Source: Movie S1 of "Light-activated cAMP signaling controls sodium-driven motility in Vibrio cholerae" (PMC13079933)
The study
The authors ask whether visible light affects swimming in Vibrio cholerae, a bacterium driven by a sodium-powered polar flagellum, and what signalling might be involved. They record cells by dark-field microscopy and track single cells.

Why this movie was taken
It is the broadband visible-light (400-700 nm) recording; companion movies use blue, green or red bands. The cells are V. cholerae O1 strain AJ10, isolated from a river in Okinawa, with no mutation or drug mentioned. Single panel, greyscale, no fluorescent marker: cells appear as bright short rods on a darker background. A yellow label gives the strain and the light state, "Light off" in the first frame and "Light on" in the last. In the related figure, dim is 0.01 and bright 100 µmol per square metre per second; that these exact values apply here is not stated. The paper says such videos were recorded at 60 frames per second for 10 to 20 s; the playback speed of this file is not stated, and many frames are repeats. No clock or scale bar is visible in the two frames seen.

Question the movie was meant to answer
Does the cells' swimming differ between light off and light on, and if so how and when?

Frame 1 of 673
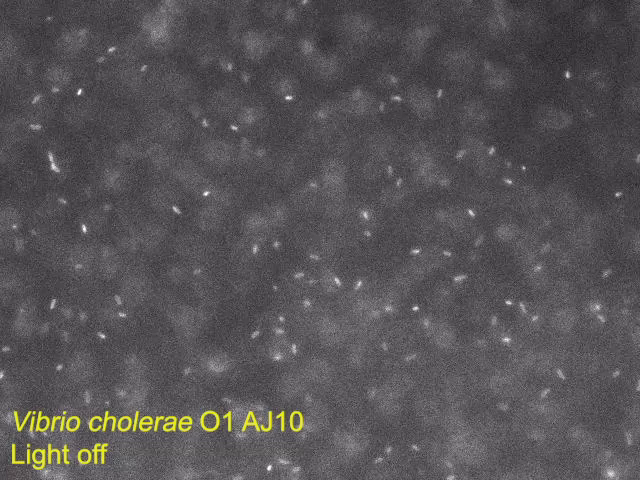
Each *Vibrio cholerae* cell here is a short, curved rod pushed by one sheathed flagellum at its pole, too thin to see at this contrast, which comes from light scattered by the cell bodies. From other work, sodium ions flowing inward through the PomA/PomB stator units turn the motor. Counterclockwise rotation pushes the cell forward and clockwise rotation pulls it backward, and a flick of the flagellum as forward swimming resumes reorients the body (PMC11940527, PMC8478464). Chemoreceptors set how often the motor switches, through the kinase CheA and phosphorylated CheY, while sodium-motive force and stator function largely set speed. Light could therefore act on switching, on speed, or on both, through a photoreceptor or less directly through metabolism or heating; the movie can show the behaviour but not the pathway.

With the stimulus light off, the population is dispersed and free of large clusters, and the rods point in many directions with no obvious common heading. The broad, hazy patches behind the sharp rods are scatterers out of focus; one frame cannot say whether they are swimmers at other depths, stuck cells or dirt. One longer, bent object is probably a dividing cell or two touching cells. A single frame cannot tell swimmers from drifting or stuck cells either, so the baseline of speed and turning must come from the next frames.

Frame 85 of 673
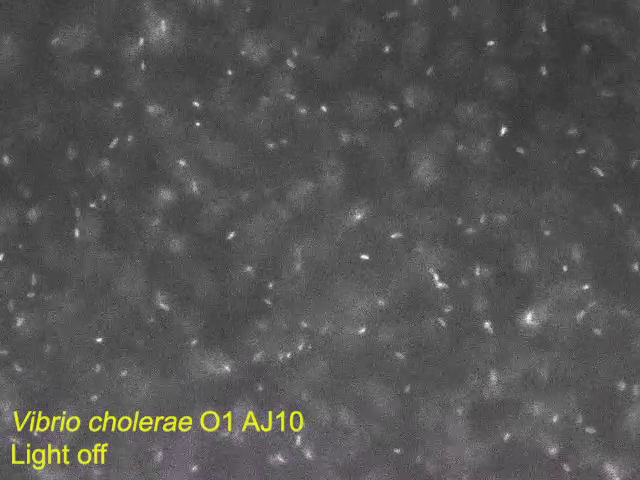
Before the light comes on, most of the population is already swimming. The swimmers cover about two and a half body lengths every ten movie frames, each along its own heading, so bulk flow or Brownian motion cannot explain the movement and sodium-driven flagellar rotation is the likely cause. Cell density stays similar and no gathering appears.

About one in six of the sharp rods hardly moves, and a dozen or so keep nearly the same place for tens of frames. These are probably non-motile or surface-held cells. The broad hazy patches also stay where they were, so most of them are not swimmers in other layers but fixed objects out of focus, perhaps cells stuck to the glass or dirt.

The motors also switch. A rod near the centre (around frame 49) and two slower ones (around 33 and 71) run out a body length or two, stop and retrace their path, as expected when flagellar rotation reverses. In other work this species alternates long forward runs with short backward ones and a flick (PMC8478464). The long, bent object has left its starting place, so it was not stuck there. The dark baseline is therefore vigorous, undirected swimming with reversals; playback speed is unknown, so its rates cannot be put in seconds.

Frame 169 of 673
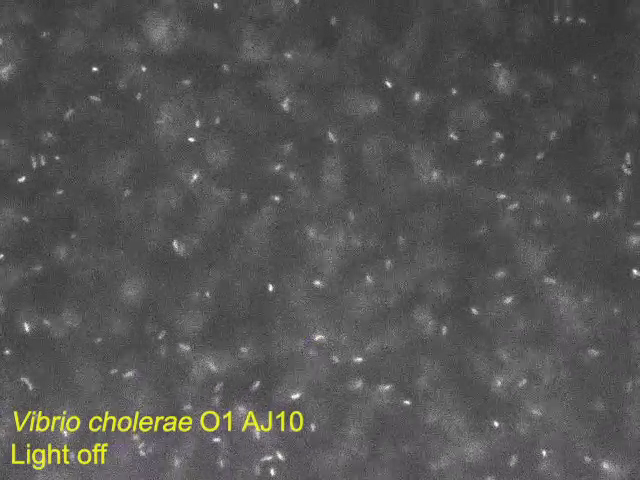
The population keeps swimming at its dark baseline: the light is still off, and cell density, the mix of headings and the distance swum per movie frame have not changed. That steadiness fits a stable sodium-motive force driving the flagellar motors, though the movie does not measure that force.

Not every cell is equally fast. About one sharp rod in six barely moves, and several of these sit where they sat in the previous interval. One elongated bright body low in the centre creeps along its long axis by about three rod lengths in the later half. If it is one object throughout, it is probably a slow swimmer, perhaps a dividing cell.

Motor switching continues in the dark. Around frames 155 to 157 a rod near the left edge and another low in the field each advance, stop and go back along nearly the same line. Short rows of similar, evenly spaced rods could be one swimmer caught repeatedly by frame blending, so they are not evidence of chains.

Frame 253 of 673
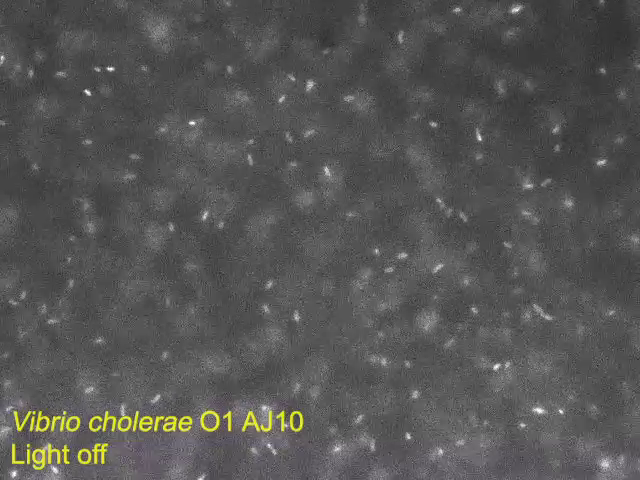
The population is still swimming at its dark baseline, with no visible change in density, shared heading or distance swum per movie frame. The flagellar motors are evidently still powered, with no sign of slowing or gathering before the stimulus.

The elongated body noted earlier now reverses. It stops around frame 175 and creeps back along its long axis, about five rod lengths by frame 225, while staying in roughly the same orientation, before it blurs. If it is one cell throughout, it is a slow swimmer whose motor switched direction, not one held to the glass. Its slowness would fit its length, since longer *V. cholerae* cells swim more slowly in other work (PMC11708025). Other rods also turn back along their paths in this interval.

Another bright rod right of centre stays nearly in place for part of the interval while its neighbours turn over, then is gone. It may have paused, swum toward or away from the viewer, or been briefly held at a surface. A bright patch near the lower right corner persists and is probably attached material or cells.

This variation and switching exist without the stimulus, so a few slow or reversing cells after light-on would not by themselves show a response.

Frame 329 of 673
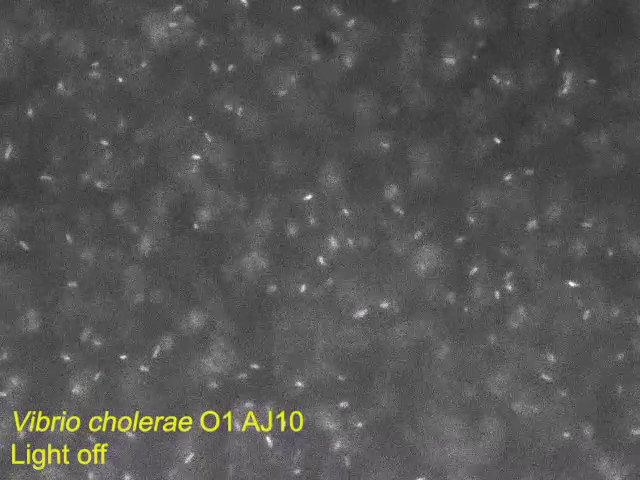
The population is still swimming at its dark baseline, with the light off and no change in cell density, spread of headings or distance swum per movie frame. The flagellar motors are evidently still powered.

One bright rod toward the lower right gives a clean look at motor switching before the stimulus. It advances about five body lengths until roughly frame 275, stops, and backs away over nearly the same path by about frame 295. Because it ends close to where it began, it could be mistaken for a held cell, but it swam out and back, as expected when the flagellum changes from pushing to pulling or the reverse.

A minority is truly slow. About eight near-immobile rods at the end of the dark period have kept their places, some since the first frames, while shifting a little and changing angle. They are probably non-motile or held at a surface. In other work, *V. cholerae* near surfaces can be slowed or briefly arrested by its flagellum or MSHA pili, but neither is visible here. The dark baseline thus holds steady swimmers, reversing swimmers and a standing set of non-swimmers, against which the light can be judged.

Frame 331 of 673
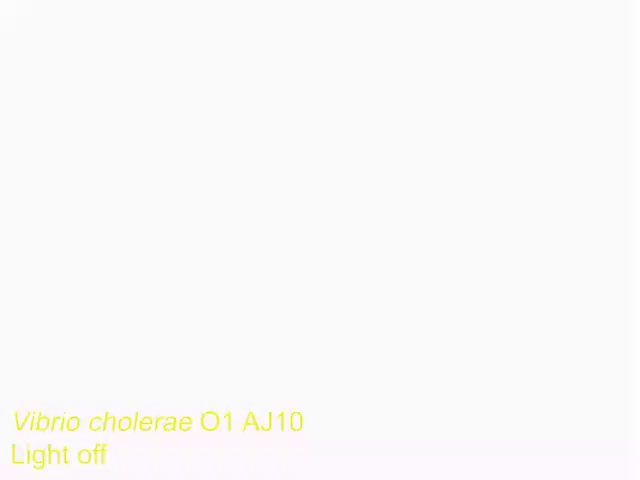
The cells have probably just received the bright-light stimulus, but their response cannot be seen yet. Within two frames the whole field goes from dispersed swimmers to uniform white, far too abrupt and even for anything the bacteria could do, such as gathering or scattering more light. The likeliest cause is a step up in illumination that saturates a camera set for dim light, though an editing flash is possible. The caption still reads "Light off", so if this is the step, the caption lags behind it and this frame is the better estimate of stimulus onset.

The timing matters because, in other bacteria, a change in CheA activity reaches the motor through phosphorylated CheY within a few tenths of a second. A fast change in switching could therefore begin while the cells are hidden, whereas a metabolic or heating effect might build more slowly. The absence of visible cells here says nothing about stopping, lysis or loss of motility.

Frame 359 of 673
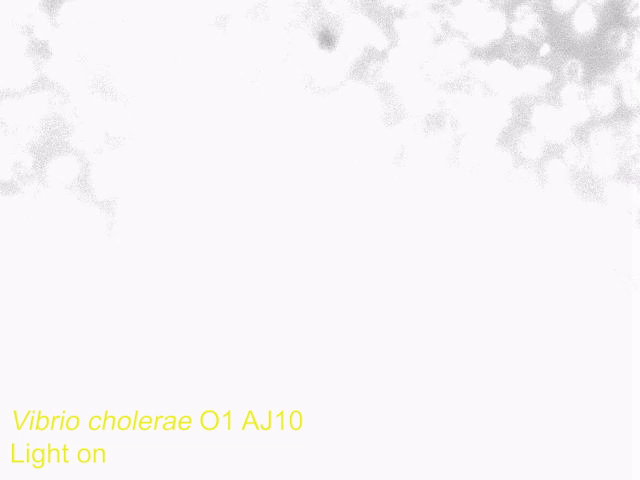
The cells are now in bright light, and any first response in their swimming is still hidden by camera saturation. The field stays mostly white and starts to regain contrast only in the upper part, while the caption has changed to "Light on". This supports a real step in illumination over a brief editing flash, with onset somewhat before the caption.

The rounded white shapes that reappear are mostly the overexposed hazy background patches already fixed in place in the dark, widened and merged by saturation. They are not evidence that rods have swollen, rounded up or gathered. Body axes and paths cannot be read, so neither speed nor switching can be judged.

If light acts through CheA and phosphorylated CheY, the motors could already have changed their switching during this gap. The first clear frames may therefore show a response already under way, or even partly adapted, and the true delay may not be recoverable.

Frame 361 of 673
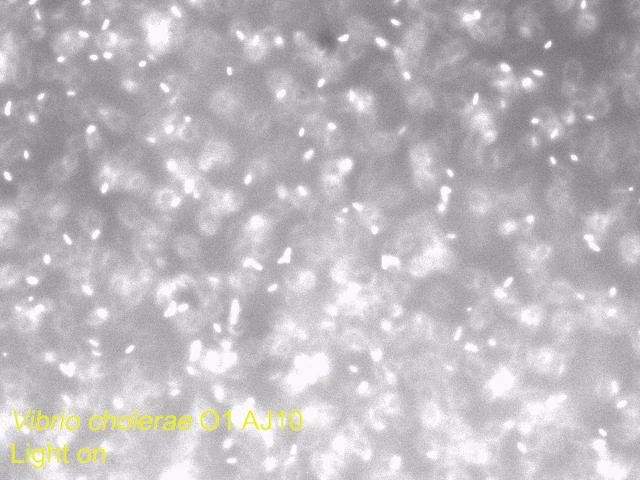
The population comes through the light step as intact, dispersed rods still pointing in many directions, but whether their swimming has changed cannot yet be told. Contrast returns within a frame or so, far faster than cells could redistribute, so the camera has evidently adjusted to the brighter field. This confirms that the whiteout was saturation and that the cells stayed in view, with no sign of mass lysis, alignment or wholesale clumping.

Many of the hazy patches stand where they stood in the dark and now simply scatter more light. They are fixed, out-of-focus objects, so they do not show that the population has gathered. A few angular or V-shaped bodies could be touching or overlapping cells, dividing cells, or single swimmers that turned during an exposure or blended frame. Similar bent shapes occurred in the dark, so they are not evidence of more frequent switching.

Roughly 30 movie frames of light exposure went unseen, ample time for CheY-based signalling to act if playback is near real time. The coming paths must show whether speed or turning differs from the dark baseline.

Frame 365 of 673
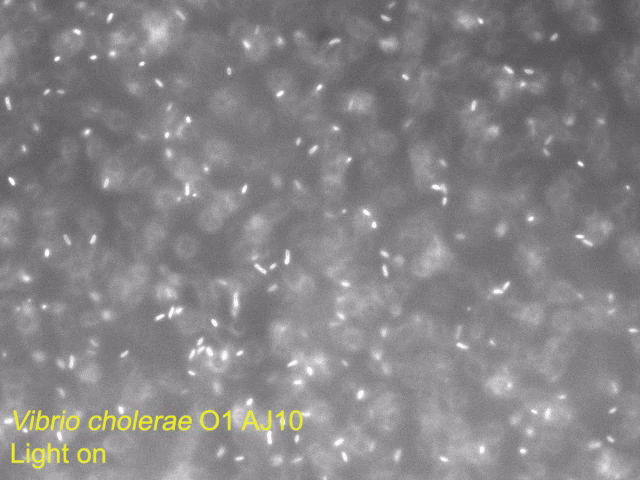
The cells are still swimming in bright light: many rods advance by up to about a body length, neighbours go in different directions, and a few, including some near the upper left, barely move. This argues against an immediate, complete motor arrest across the population, as flagellar rotation is probably still driving the movers. Such varied headings also show no common steering.

As saturation eases, many of the angular bodies seen at the last frame separate into two rods at an angle, and two bright masses low in the field break into several distinct cells. Those masses were close groups of in-focus rods, perhaps chance crowding or cells near a surface, lying over the fixed haze. Two rods at an angle could also be one swimmer recorded twice by frame blending, so they are not proof of turning.

The first step that can be measured, about three quarters of a body length over two movie frames, matches the equivalent steps in the dark. The first readable swimming in light is therefore no faster or slower per frame, although few cells can be followed and the interval is too short for a reversal rate.

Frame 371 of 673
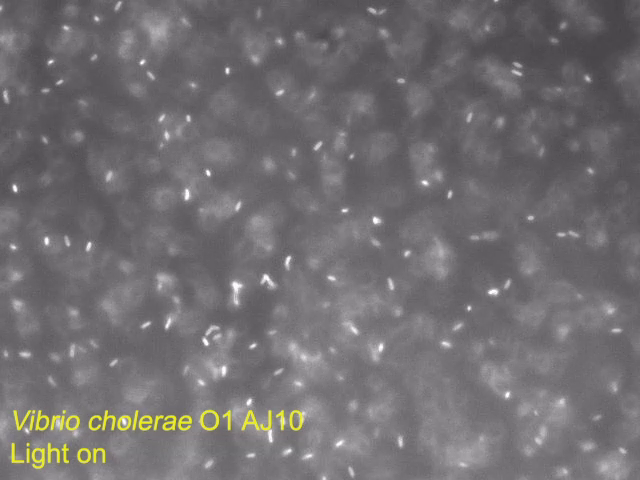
Most cells keep swimming independently in bright light, and over this short interval some can be followed individually. One rod above the central V-shaped pair advances nearly two body lengths along its axis without turning, as expected if its flagellum drives one uninterrupted run. That is typical: swimmers cover just under two body lengths in these six frames, the same as in an equal stretch of dark movie. Others hardly move, but rods that hardly move were also about one in six in the dark, so light has not visibly enlarged the slow fraction.

The pair of separate rods in the centre closes into contact and then forms an inverted V. This makes them probably two cells meeting, rather than one swimmer doubled by frame blending. The crowded group below them loosens, so those cells were not all stuck together; chance crossings are the simpler explanation.

No population-wide arrest or burst of reversals is evident, but the window is too brief to measure switching. Fading haze reflects continued camera adjustment, not cell loss.

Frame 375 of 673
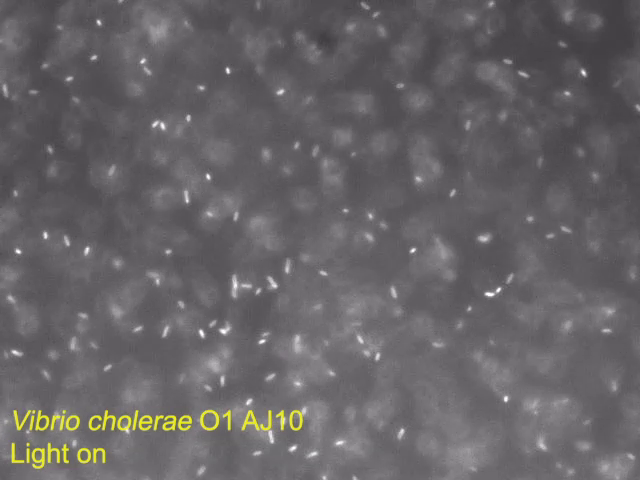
The cells are still swimming independently in bright light, and their close contacts are brief. In the central inverted V, the lower-left arm draws away as a separate short rod while its partner barely moves. This supports two cells that met, rather than one bending swimmer. In the neighbouring T, the crossbar pulls clear as a single rod moving roughly along its own axis, as an actively swimming cell would. The crowd below also opens further. Chance crossings explain these separations better than adhesion, although one departing cell might have reversed; its incoming path is too short to tell.

Elsewhere, two parallel rods at the upper right slide apart in opposite directions, so drift cannot account for their motion. Many rods, particularly on the left, shift by less than a body length, while the typical swimmer covers about one. Four frames of the dark movie give the same distance, so slow and faster swimmers coexist much as before, with no synchronized stop or turn and no sign yet that light has changed speed.

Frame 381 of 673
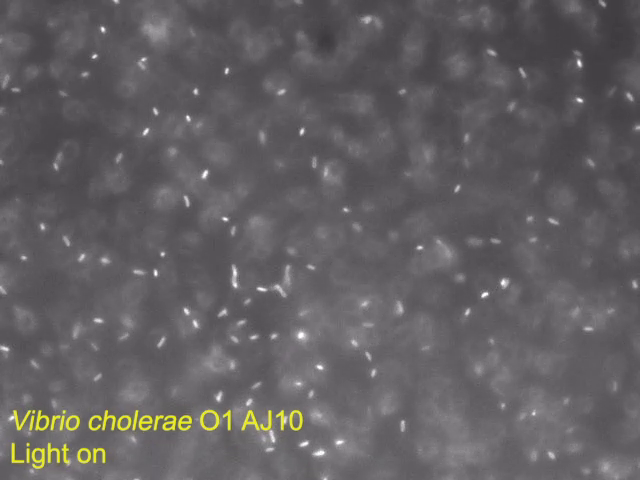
The cells keep swimming in bright light as separate, undirected runners, and several runs can now be followed across successive views. The former T crossbar continues straight along its own axis, more than a body length, until it nears the inverted V's remaining arm. The short rod that left the V also continues outward without turning. These unbroken paths fit steady flagellar rotation and argue against adhesion. Below them, two side-by-side rods slide past each other in opposite directions, which drift cannot explain.

Motion stays uneven. The long rod left of the crossbar creeps about half its length along its axis and may be predivisional or two cells end to end, while several upper-left rods scarcely move. A hazy rod below the centre shortens into a compact bright spot in place, probably by tipping end-on, although overlapping cells are possible.

Swimmers cover just under two body lengths in these six frames, as in the dark, so neither their speed on screen nor the slow fraction has visibly changed. No clear reversal or synchronized arrest appears, but the stretch is too brief to exclude reduced switching.

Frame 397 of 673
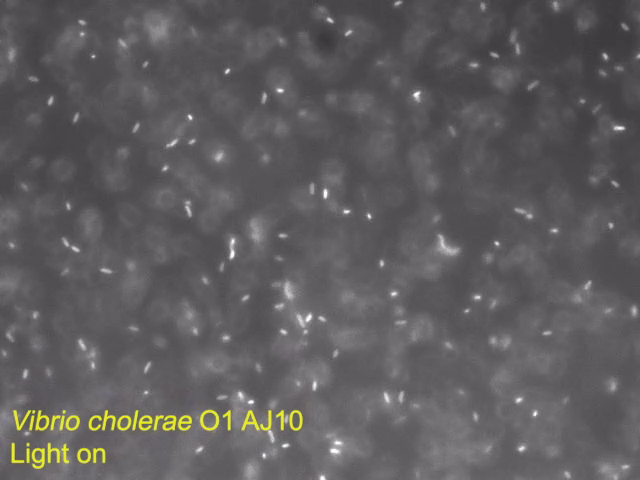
Several cells in bright light are making long, uninterrupted forward or backward runs. In the centre right, two rods advance roughly three body lengths along their axes while a neighbour travels a similar distance the opposite way; none turns back. A vertical rod above them runs straight too, more slowly. Swimmers still cover about two and a half body lengths per ten frames, as in the dark, so this is not faster or slower swimming than before.

Straight runs are not the whole picture. A slow rod near the left edge goes out about a body length, stops around frame 383 and goes back, and another near the right side turns back around frame 395. Their motors probably switched, so bright light has not stopped reversals. Similar out-and-back paths occurred in the dark.

The compact bright spot lengthens into a rod as it moves, supporting the idea of a cell tipped end-on that swings back into plane. It then meets a rod leaving the old V, again by chance crossing. The former T crossbar stalls on reaching the V's arm and blurs with it, probably from contact or loss of focus. The long double rod creeps about its own length, while a rod in the upper left stays put, as it did before the light came on, and may be attached.

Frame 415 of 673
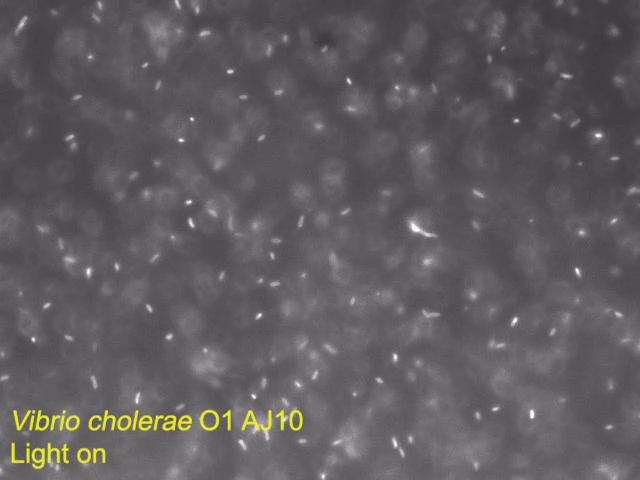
Many cells in bright light keep swimming in uninterrupted runs, with no common heading. The antiparallel pair low in the centre has separated by many body lengths, each cell travelling straight along its axis without reversing, as expected if its motor holds one rotational direction. To their right, two rods approach at an angle and touch.

Other cells do switch. A rod left of centre swims down about three body lengths, halts around frame 407 and backs up by a similar distance, at a slightly different angle. This is the clearest reversal so far in light and shows that light has not locked the motors in one direction.

The curved bright body right of centre glides about its own length while alternating between S-shaped and bent outlines. It is probably a long, helical or undivided cell rolling as its flagellum turns, though joined cells are possible.

Motility is still mixed. The long double rod creeps onward and fades from focus. The stalled rod near the old V stays put after its neighbour has faded, so the collision I suggested probably is not what holds it. Several upper-left rods also stay fixed, at least one of them since the dark, and may be surface-held. About one rod in six barely moves, as in the dark, and swimmers cover the same distance per frame, so no change in speed or in the slow fraction is visible yet.

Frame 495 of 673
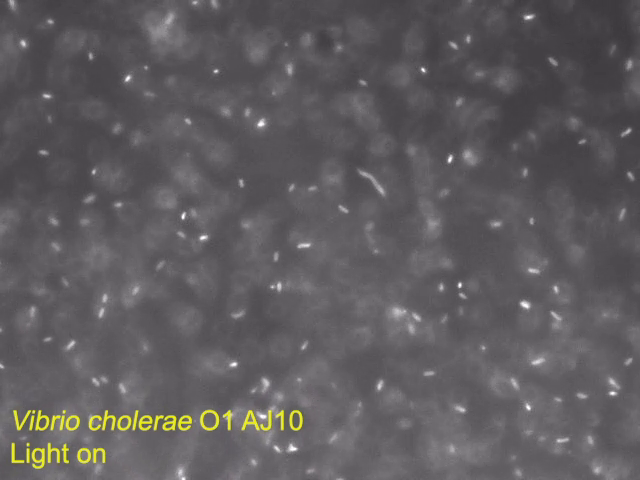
The swimmers suddenly cover more ground on screen. Until about frame 421 they travel about two and a half body lengths per ten movie frames, as in the dark; from about 425 they travel nearly four. Every swimmer followed across the change speeds up together within a few frames, by roughly one and a half times, and the population stays at the new level. It could be read as light making the cells swim faster. But the change is very abrupt and shared, and the smallest steps between frames stay close to their earlier size while the large ones grow, as if more recorded images were being skipped. The file's playback rate therefore probably changed, and the flagellar motors need not have.

The cells are otherwise as before: vigorously motile, with mixed headings and no lasting arrest. Switching continues. Rods around frames 433 and 451 swim up, stop and retrace their paths, so sustained light has not abolished reversals.

At least one held rod in the upper left keeps its place, as it has since the dark, so it is not a cell that light stopped. A brief crowd low in the centre loosens again, as expected of crossing paths. The long curved cell shortens and blurs nearby, probably tipping out of focus. Late on, a long, gently S-shaped rod sharpens up and to its left. It may be the same cell returning, or another undivided cell.

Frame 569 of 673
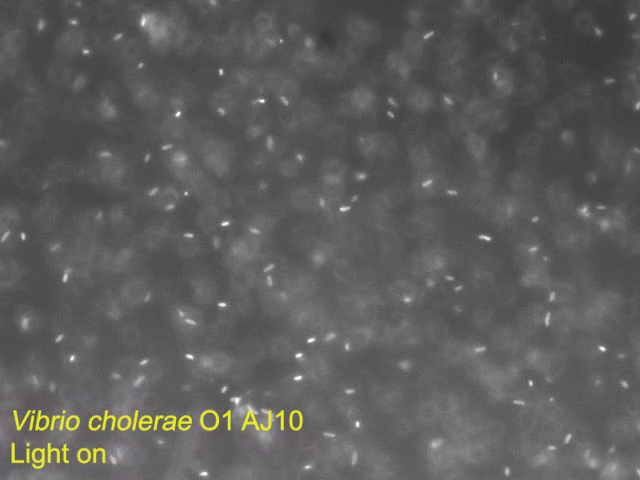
Under sustained bright light the population is still motile and undirected, with nearly all short swimmers again exchanging places. They keep the larger travel per movie frame, nearly four body lengths every ten, without further rise or decline, so there is no lasting arrest, gathering or slow adaptation of speed. Some still reverse: one left of centre swims out, stops around frame 507 and goes back along its path.

The long, S-shaped cell supplies the clearest path. It travels up and left roughly along its long axis for three to four times its own length, without visibly doubling back, at about two thirds of the pace of the short swimmers. Filamentous *V. cholerae* also swim more slowly than short cells in other work (PMC11708025). Its outline fades and sharpens on the way, as expected of a long body rolling or tilting through focus. Such a persistent heading fits a motor turning mostly one way. Late on, only short bright rods lie near its projected path, so its fate is uncertain.

By contrast, a rod just below and left of that cell's starting point holds its place within about a body length and swings through several angles. It is probably attached at one point and pivoting, perhaps by flagellum or pili. A rod has been held near that spot since the dark, so it does not show a light effect.

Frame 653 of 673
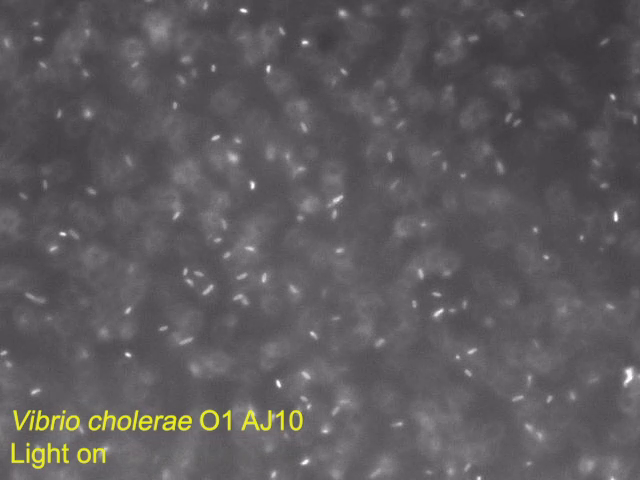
Under continued bright light the cells keep swimming, with no sign of a delayed arrest, common heading or lasting aggregation. Swimmers still cover nearly four body lengths per ten movie frames, so their pace on screen neither rises nor falls over this interval. The hazy patches seen since the dark period stay put, so bulk flow again does not explain the turnover; sodium-driven motors are the likely cause.

Reversals continue. A rod left of centre swims out and returns around frame 573, and another approaches, dims as if tipping out of focus, and comes back along the same line around frame 635. Motors therefore still switch long after light onset. A standing set of about 15 sharp rods hardly moves, similar to the number in the dark, so light has not visibly added arrested cells.

V- and T-shaped pairs form near the centre and are soon gone, as expected of crossing swimmers rather than adhering cells. The loose group left of centre at the end has mixed headings and is probably another chance crowd. A larger bright body at the right edge could be touching cells, but it appears too late to judge.

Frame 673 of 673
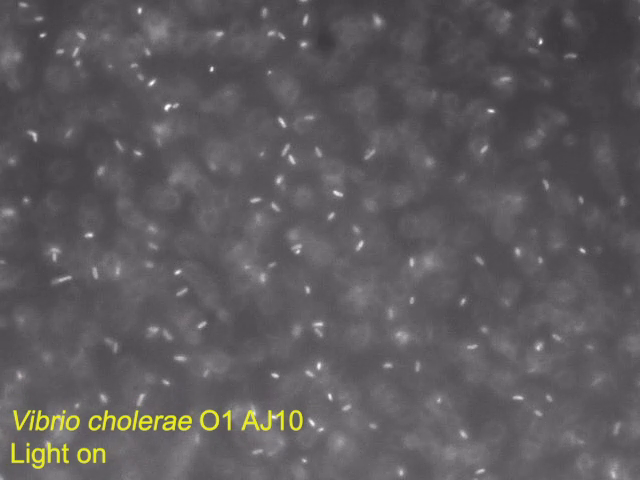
At the end of the recording the cells are still swimming in bright light at the same pace on screen, with headings still mixed. In the loose group below left of centre, several cells cross. One rod runs steadily down and away along its long axis for the whole interval and fades among others; a rod from the left and one from below swim up through the same spot. Their crossing looks like one cell backing off and returning, but the incoming rods are separate cells, so this is not a reversal.

Other cells also keep their direction. Two rods that briefly form an inverted V near the centre part along diverging straight paths, and another runs at least three body lengths. The large bright body at the right edge breaks into smaller ones and is gone, so it was probably touching cells.

Overall, motility survives the light step without arrest, alignment or clumping, and reversals, seen earlier both in the dark and in light, persist. Whether light raises swimming speed cannot be settled here: distance per movie frame grew by about half, but only some 60 frames after the cells reappeared, in one step that probably came with a change of playback. A role for CheY-based switching or another pathway cannot be read from the movie.

